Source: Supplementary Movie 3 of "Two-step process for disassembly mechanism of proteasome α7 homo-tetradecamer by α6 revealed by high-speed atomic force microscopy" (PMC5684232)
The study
The authors use high-speed atomic force microscopy (HS-AFM) to film single purified protein complexes in buffer. Human α7 on its own self-assembles into a double ring of two stacked seven-subunit rings; the authors study how α6, mostly a monomer in solution, interacts with α7 assemblies. Both proteins were made in E. coli; no cells are filmed.

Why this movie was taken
It looks at α7 heptamers (seven-subunit rings, named in the opening label) just after wild-type α6 was added to the buffer (final 1 µM; the matching figure says less than 5 min after addition). α7 lies on APTES-treated mica. There is no fluorescent marker: colour is surface height, with black the low background and brighter yellow taller. Single panel, tapping mode, 10 frames per second, played in real time, no printed clock. Scale bar 10 nm (opening frame). The file repeats frames, with about 199 distinct ones.

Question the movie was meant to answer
Does α6 interact with the α7 rings soon after it is added and, if so, where and how does this behave over time?

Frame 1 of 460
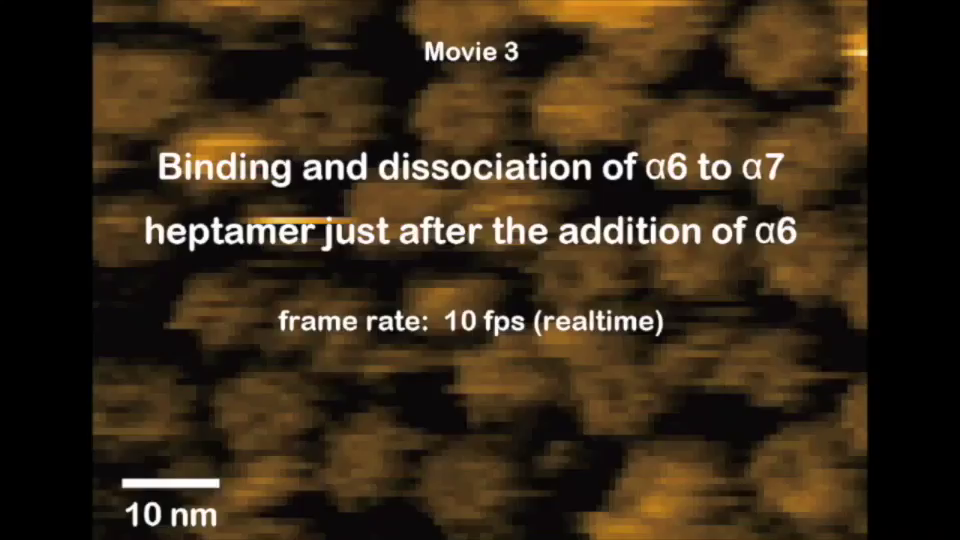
The parts here are two purified subunits of the human 20S proteasome. In the cell, one copy each of α1 to α7 forms the ring that caps the proteolytic chamber and gates substrate entry, with α6 sitting between α5 and α7. Without its partners, α7 fills all seven positions itself, and two such rings stack into a double ring, whereas α6 stays mostly monomeric. The experiment asks whether freshly added α6 can engage these α7 rings, whether on the exposed face, in the central pore or at the rim, and whether it stays. A lasting contact should hold a raised feature in place from scan to scan, while a weak one should come and go.

At this moment, α7 is already assembled and crowded on the mica, lying face-up: many particles are roughly 10 nm across, and several show a central depression ringed by lumpy subunits. Height alone cannot tell me here whether a second ring lies beneath. A few rings carry taller patches, which could be bound α6, but tilted or overlapping α7 would look similar. Short horizontal streaks suggest molecules moving during the line-by-line scan, or unstable tip contact. One frame cannot show binding or release, so this is the starting point for judging both.

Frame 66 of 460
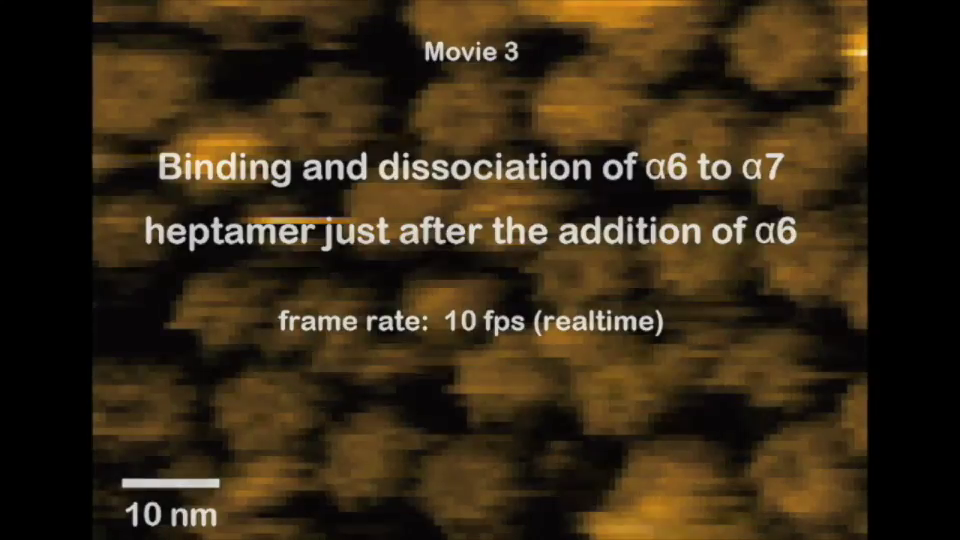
The α7 rings show no real change over this interval, because the opening still holds a single scan on screen: every ring, taller patch and even the streaks left by moving molecules or unstable tip contact stay identical. Molecules that are moving or exchanging would not reproduce the same streaks from one scan to the next. The persistence of the taller patches on some rings therefore says nothing about how long α6 stays bound, and the first scan remains the only evidence so far. The slight softening of heights at the end comes with the title fading out, so it should not be read as α6 arriving or leaving.

The opening label claims both binding and dissociation, but neither has been shown yet. The test begins with the live scans: a bound α6 should add height at one place on an α7 ring whose outline otherwise stays put, then that height should disappear while the ring remains.

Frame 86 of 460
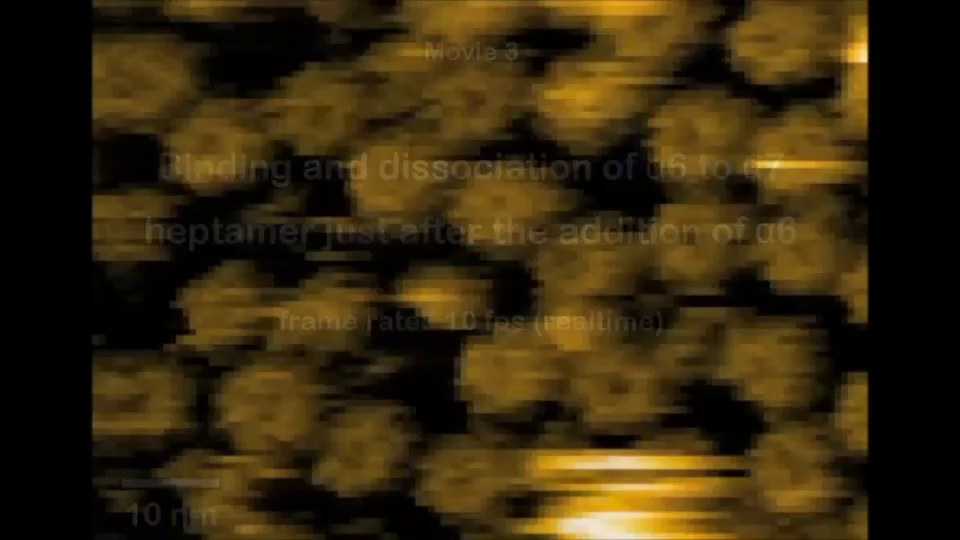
The live scans give the first good candidate for a short-lived α6 contact on an α7 ring. The ring just above the very tall patch near the lower edge showed a central depression at first. It then carried extra height across its face, which became streaky, and by the end it is again a ring with a visible depression in the same place. That fits α6 sitting on the exposed face, probably over the pore, then leaving without breaking the heptamer. The loss falls within a few movie frames. The arrival is harder to time because the held opening scan blends into the live ones. The streaks suggest a mobile or weakly held molecule.

A ring in the upper part keeps its raised patch throughout, while the smaller central particle becomes taller later. The lower patch grows far taller and wider than one ring, so it is more likely several molecules or loose material than a single α6. Most neighbouring rings stay put, so tip disturbance is not general, though local tip effects remain possible.

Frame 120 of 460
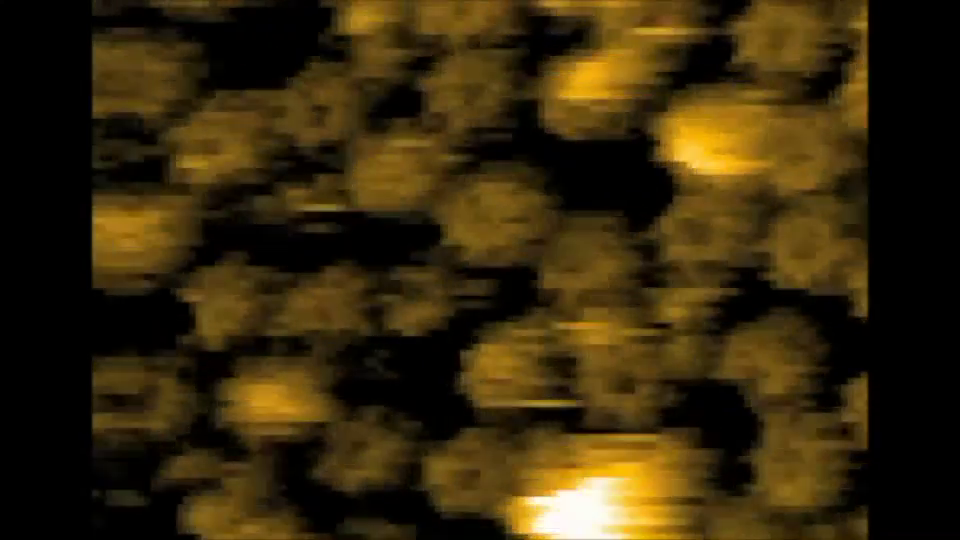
Α6 now appears to land on several α7 rings, giving clearer arrivals than before. The ring at lower left and one at upper right both kept an open central depression through most of the interval. Then, in the same scan, each gained a tall cap that hides the depression and is still there at the end, while neighbouring rings keep their height. A ring at the left edge also rises late, and the ring below the upper-right cap is raised over its upper half for one scan only before its pore shows again, so some contacts are already very short. The caps sit over the ring faces rather than only in the gaps between rings, so α6 probably docks on the exposed α7 surface, though the lateral blur of the tip prevents assigning a subunit. Stray α7 or aggregate could look similar.

The upper ring I described as keeping its patch actually loses and regains height, ending taller, which suggests repeated binding or a mobile molecule. The small central particle loses its raised cap and ends as a low, ring-like particle. The very tall lower mass briefly collapses, uncovering an intact α7 ring beside it, then regrows to full height in the scan in which the two caps land. That is how loose material would behave, unlike a single bound α6, and it could be a source of what landed.

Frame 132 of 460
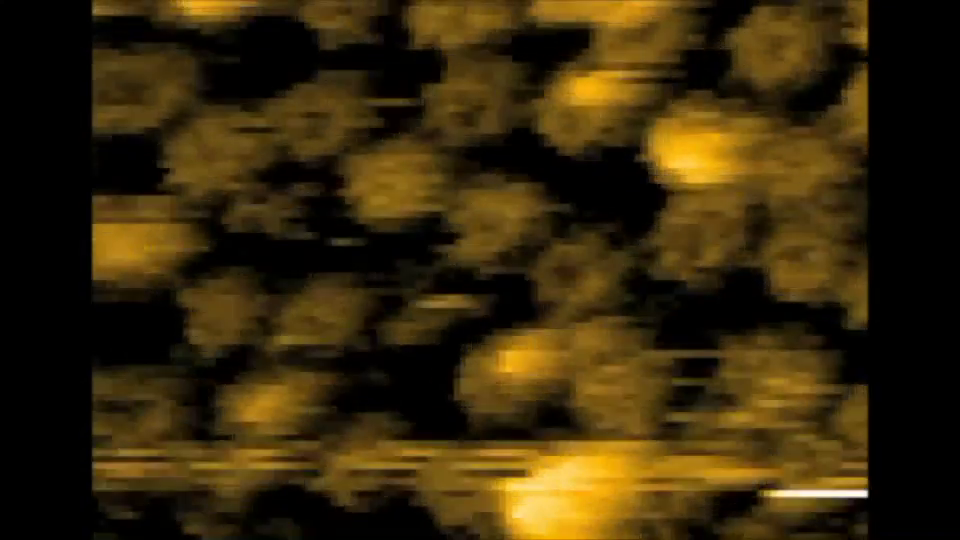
Α6 appears to be binding α7 on two timescales: some contacts last across many scans, while others are gone almost at once. Near the upper right, the ring beside the capped one carries a tall patch for a single scan and then reads as a plain ring again, consistent with a very short visit. The caps at upper right and the left edge stay, while the lower-left one persists but loses some height and becomes uneven.

The ring up and to the left of the tall lower mass, just below the centre of the field, gains a new cap late in the interval, first cut off sharply along a scan line, then compact and still there at the end. The ring outline survives beneath it, so this looks like addition to its face rather than rearrangement of the heptamer. The lower mass loses height, probably by shedding loosely held material.

Long streaks crossing many particles are tip or feedback disturbances, not binding. One precedes the new cap on that ring, so tip-delivered material remains possible.

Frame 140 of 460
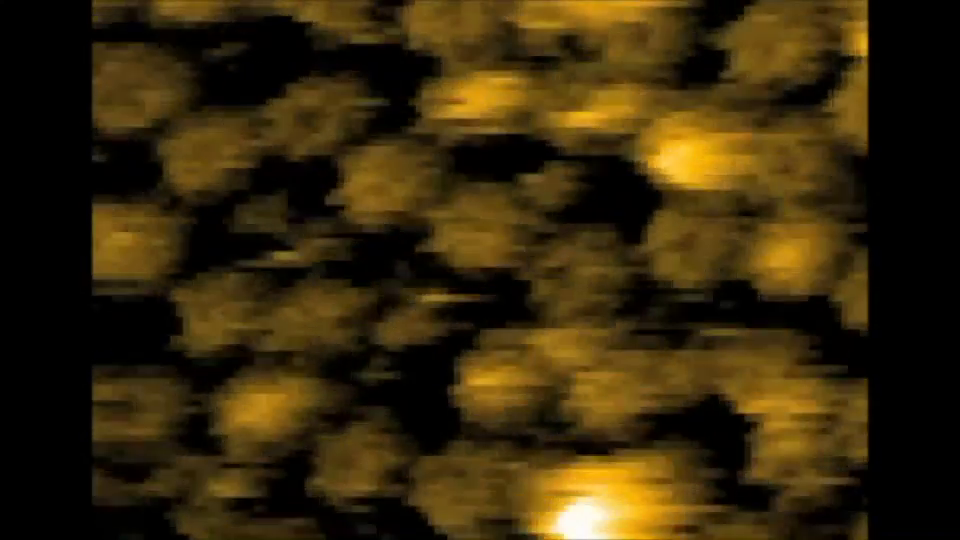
Α6 keeps landing on α7 rings one at a time, and some of the extra height is already fading, as expected for reversible docking. At the right, the ring below and to the right of the tall upper-right cap starts with an open central depression, then gains a rounded cap over its face and keeps it through the later scans. An upper-central ring stays open until the last scan, when it too is capped; a single scan cannot show whether that contact will last.

The left-edge cap loses height in steps, while the ring just below centre, up and left of the lower mass, loses its compact peak and ends broader and lower. A mobile or partly detached α6 could explain both, but neither ring clearly returns to an open pore. The upper-right and lower-left caps remain.

Beside the lower mass, which grows taller again, neighbouring α7 rings blur or join into a curved ridge. Crowding, shifted rings or tip disturbance is likelier there than α6 pulling heptamers apart, since rings elsewhere keep their outlines.

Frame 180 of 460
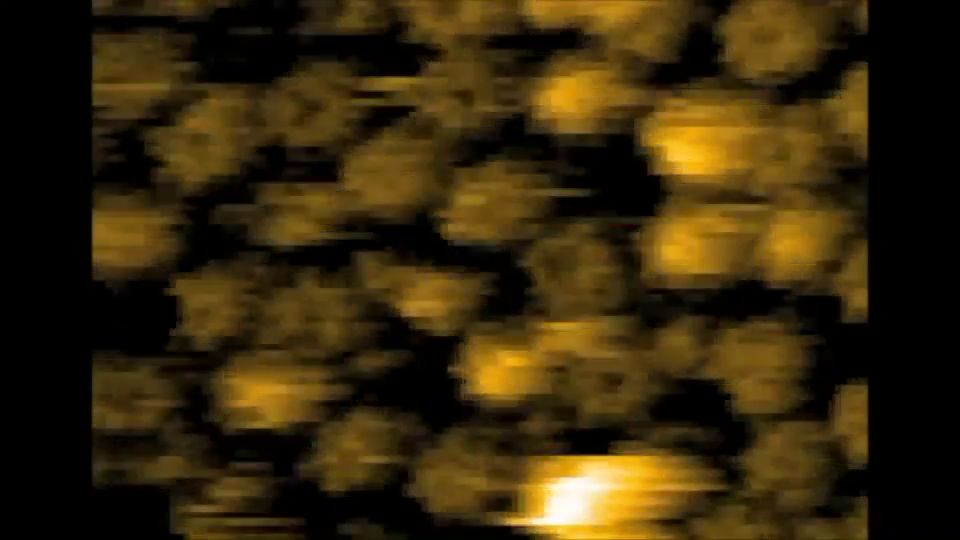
Α6 now visits the same α7 ring repeatedly, the clearest sign so far of reversible docking. At the right, the ring directly below the persistent upper-right cap starts with an open pore and is capped three times. The first two caps are cut sharply along a scan line, as if α6 landed mid-scan, and each is gone in the next scan with the pore open again. The third covers the face and is still there at the end.

Several other rings are touched just as briefly. The ring directly above the lower mass, one near the lower-right edge, one beside the lower-left cap and the central ring are each raised for a single scan and plain before and after, while the upper-central ring loses its cap by the next scan. At real-time playback such contacts last roughly 0.1 s. Other caps, at upper right, lower left, just below centre and the right, stay throughout. This spread of dwell times probably reflects different contacts on the face, or some caps holding more than one molecule.

The heptamers keep their outlines throughout, and the curved ridge resolves into separate rings, which argues against α6 dismantling them here.

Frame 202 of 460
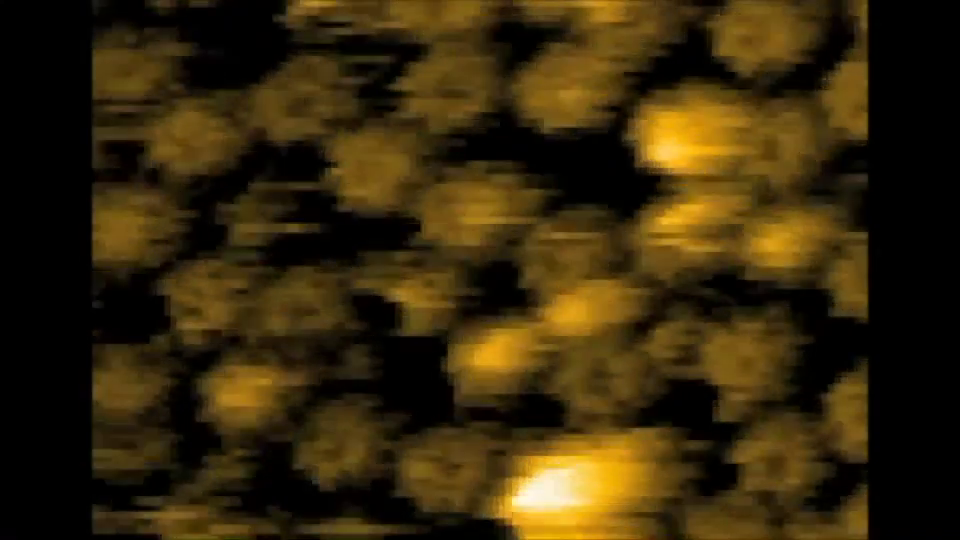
Α6 appears to leave one α7 ring cleanly while staying on others, so release is not synchronised across the field. The upper ring to the left of the persistently capped upper-right one holds its tall cap at first, then drops to the height of its plain neighbours within a few scans. It stays there to the end. A particle of full ring size remains, so the loss fits undocking rather than heptamer breakup, although its pore is not sharply resolved.

Meanwhile, a low patch near the ring just right of centre builds into a compact, tall feature and persists. It lies in the crowded space between rings, so it may be α6 held at a rim or between two heptamers, or a stray particle, rather than another face-on cap.

The upper-right cap and the two below it persist, the left one becoming ragged, probably from a mobile molecule. The lower-left cap deforms and ends smaller. Streaks beside the upper-right cap clear without leaving new height, so they were not lasting binding.

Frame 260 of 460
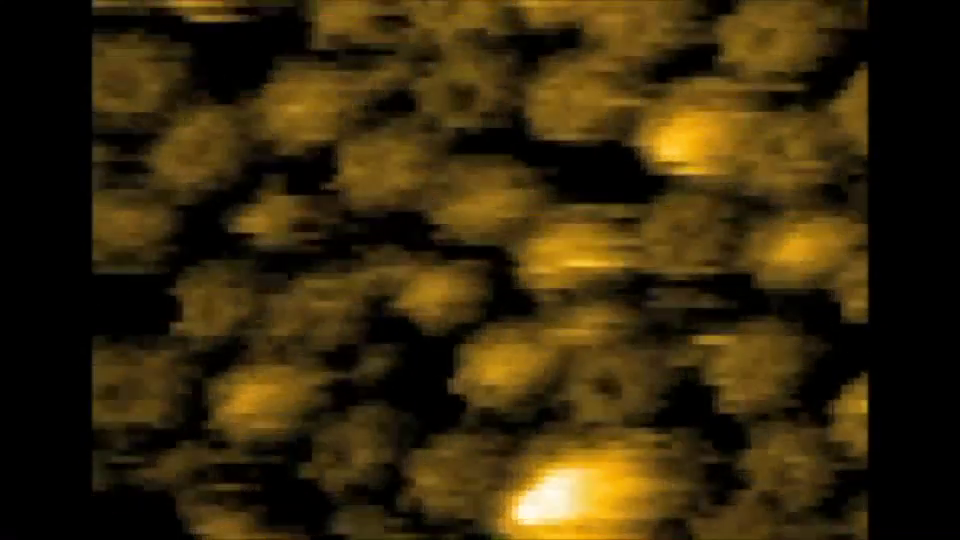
Α6 is again leaving some α7 rings and arriving at others, now with rebinding on a ring it had vacated. The upper ring that lost its cap earlier stays plain at first, gains a tall cap that becomes streaky, then reads as a plain ring by the end, a visit of about 0.8 s.

A heptamer at upper left behaves differently. Its pore is sharply open until, within about two scans, the depression fills and the whole particle stands higher, though lower than under a tall cap, and it stays so to the end. α6 seated deeper in the pore would give this, but so would a tilted ring.

Below the persistent upper-right cap, the left ring loses most of its extra height early, lingers at intermediate height for about 2 s, then shows its lumpy outline and pore. The central ring next to it is capped twice for a single scan with its pore open between, then rises within about a scan of its neighbour's final loss and ends capped. Direct transfer between the two is possible but unproven.

The feature wedged between rings, which I called persistent, also sinks, so that contact was reversible too. The caps at upper right, right, lower left and just below centre remain. The vacated heptamers stay intact, consistent with docking rather than subunit replacement.

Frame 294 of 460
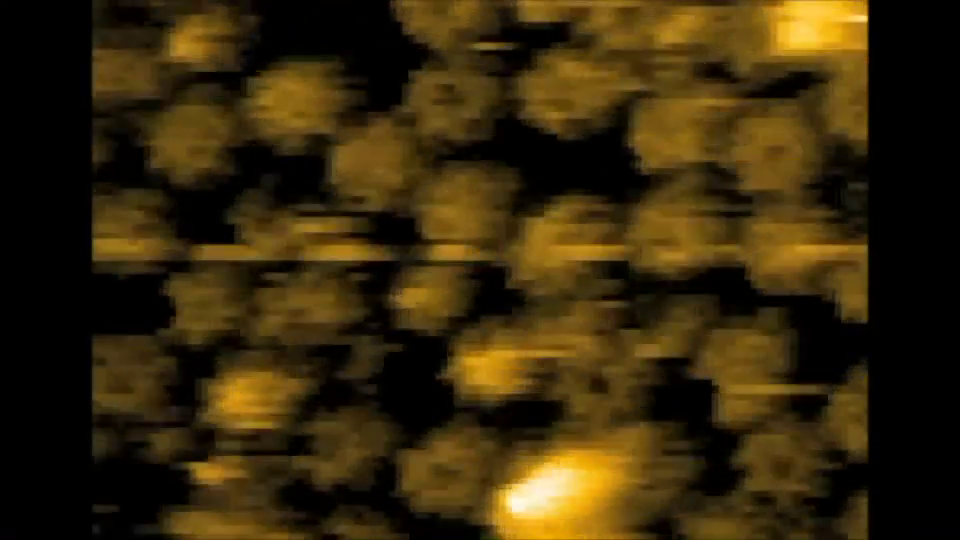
Α6 now leaves one of the two rings it had held longest, showing that even a contact lasting about 9 s is reversible. The persistent upper-right cap stays tall until nearly the end, then is gone in the last scan, leaving a full-sized particle at the height of plain rings. Its pore is not sharp, but the heptamer evidently survives.

The central ring, capped at the start, cycles much faster: it goes plain, regains a cap, loses it, then shows streaky extra height again. Repeated binding by α6, or one α6 moving loosely over the face, would both fit. The upper-central ring is capped for about one scan and then shows its open pore again, while the right-hand cap fades to near ring height after about 7 s. The lower-left cap and the one just below centre remain, and the upper-left ring stays filled.

The ring between the central and right-hand ones is capped for a single scan early on, then keeps its pore until the last scan, when it looks taller. Capture of released α6 is possible, but a tip disturbance crosses the field there. Intermittent tall material at the upper-right corner is too broad and streaky to assign to one α6.

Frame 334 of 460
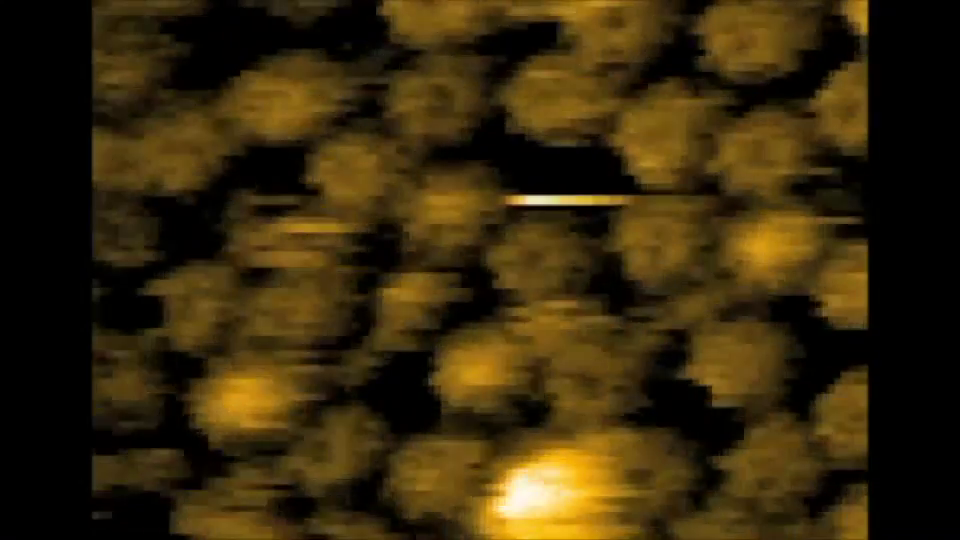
Α6 returns to an α7 ring it had vacated: the right-hand heptamer is plain early in the interval, then gains a compact cap that persists through the later scans. Docking therefore leaves the α7 face competent for another visit, as expected for reversible binding rather than lasting subunit replacement. The ring that lost its long-held upper-right cap remains plain apart from a bright streak that crosses it once, and the central ring, after its rapid cycling, now shows its pore throughout most of the interval. An upper ring is raised only briefly before its height falls again, while the lower-left cap and the one just below centre remain, and the upper-left ring keeps its filled pore.

The small central particle breaks into streaks, almost disappears, then reappears as a compact peak. It is probably weakly attached and moving during scanning, so its changes are poor evidence for ring binding. A raised particle at the upper-left corner is missing from the last few scans, possibly desorbed. The tall upper-right corner material clears to expose an intact ring. The isolated bright streak at the end is too brief to count as docking.

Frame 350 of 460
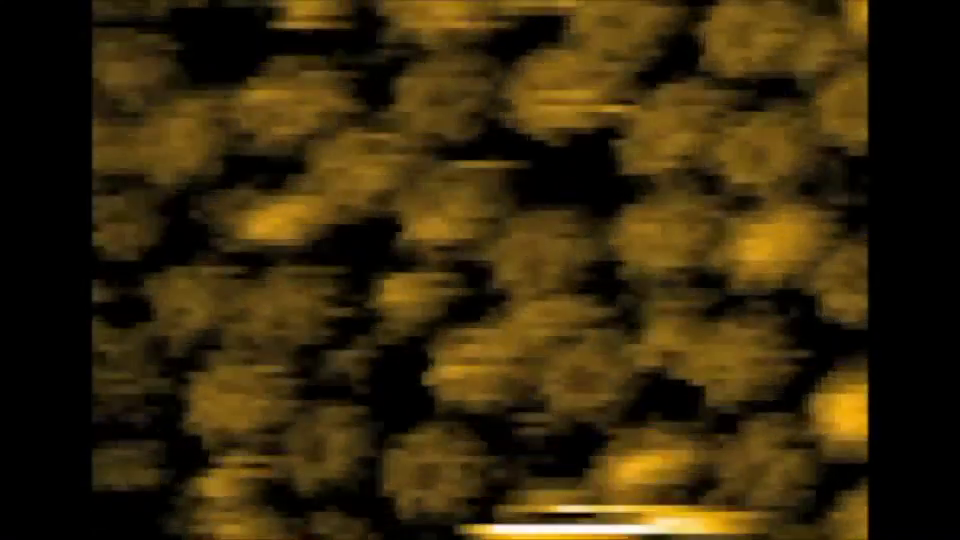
Α6 now leaves the two α7 rings on which it had lingered, while other contacts persist or begin. The lower-left cap and the cap on the ring just below centre are tall for the first several scans. Both then drop to about ring height within a scan of each other, after stays of roughly 11 and 10 s, leaving full-sized particles whose pores are not sharp; the second still shows streaks from a mobile or briefly returning molecule. A tip disturbance crosses the field just before, so help from the tip is possible, but the right-hand cap survives it, which argues against general stripping. The ring beside the mass on its left keeps its pore, so the heptamers stay assembled.

At the right edge, a ring that had been plain is partly raised in one scan and fully capped soon after, a probable new arrival.

The tall lower mass abruptly shrinks to streaks at the bottom edge, as expected of loose, aggregated material being displaced. The α7 ring on its other side, whose pore was visible earlier, keeps a compact cap that appeared while the mass was still there; this could be α6 or a remnant of the mass.

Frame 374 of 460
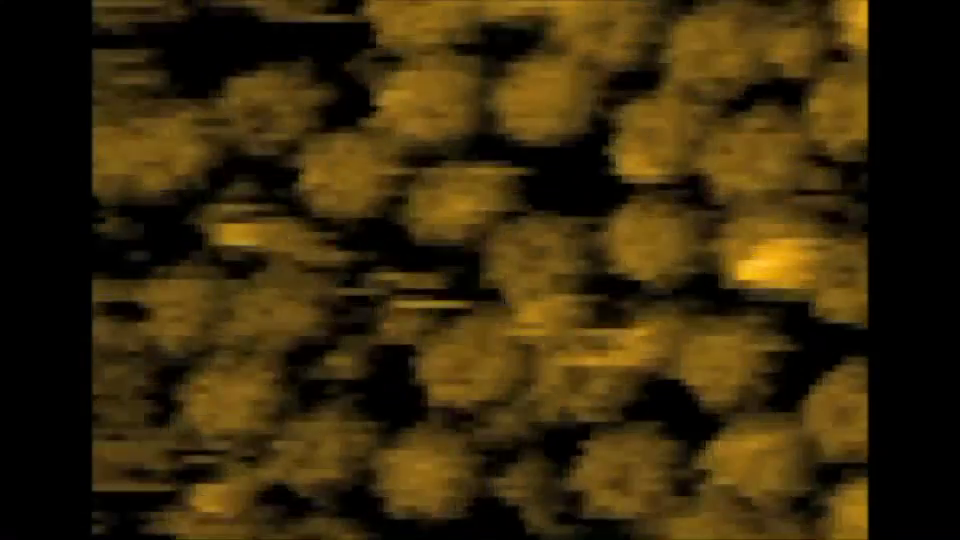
Α6 now undocks from several α7 rings at different times, and each heptamer comes through intact. At the right edge, the cap that had just arrived is gone within a few scans, leaving a plain ring with a hint of a pore, so that visit lasted under half a second. The ring beside the former tall mass keeps its cap after the mass has cleared from view, then drops abruptly to a ring with an open pore that stays to the end. A cap that outlives the mass and leaves in one step fits a docked α6 better than a smeared remnant. However, a field-wide tip disturbance sweeps by in that same scan, just before the tip reaches this ring, so the tip may have freed it.

The filled upper-left ring also empties: after about 6.5 s its height falls and its pore reopens cleanly. Within a scan of that loss, the upper-central ring next to it, open until then, fills and stays higher to the end. A short hop of one α6 from ring to ring would fit, though two independent events cannot be excluded.

The right-hand cap persists throughout, shifting across the face by the last scan, perhaps a mobile α6 or a second molecule. An upper ring rises only briefly. The raised left particle and the small central one dissolve into streaks, as weakly held material would.

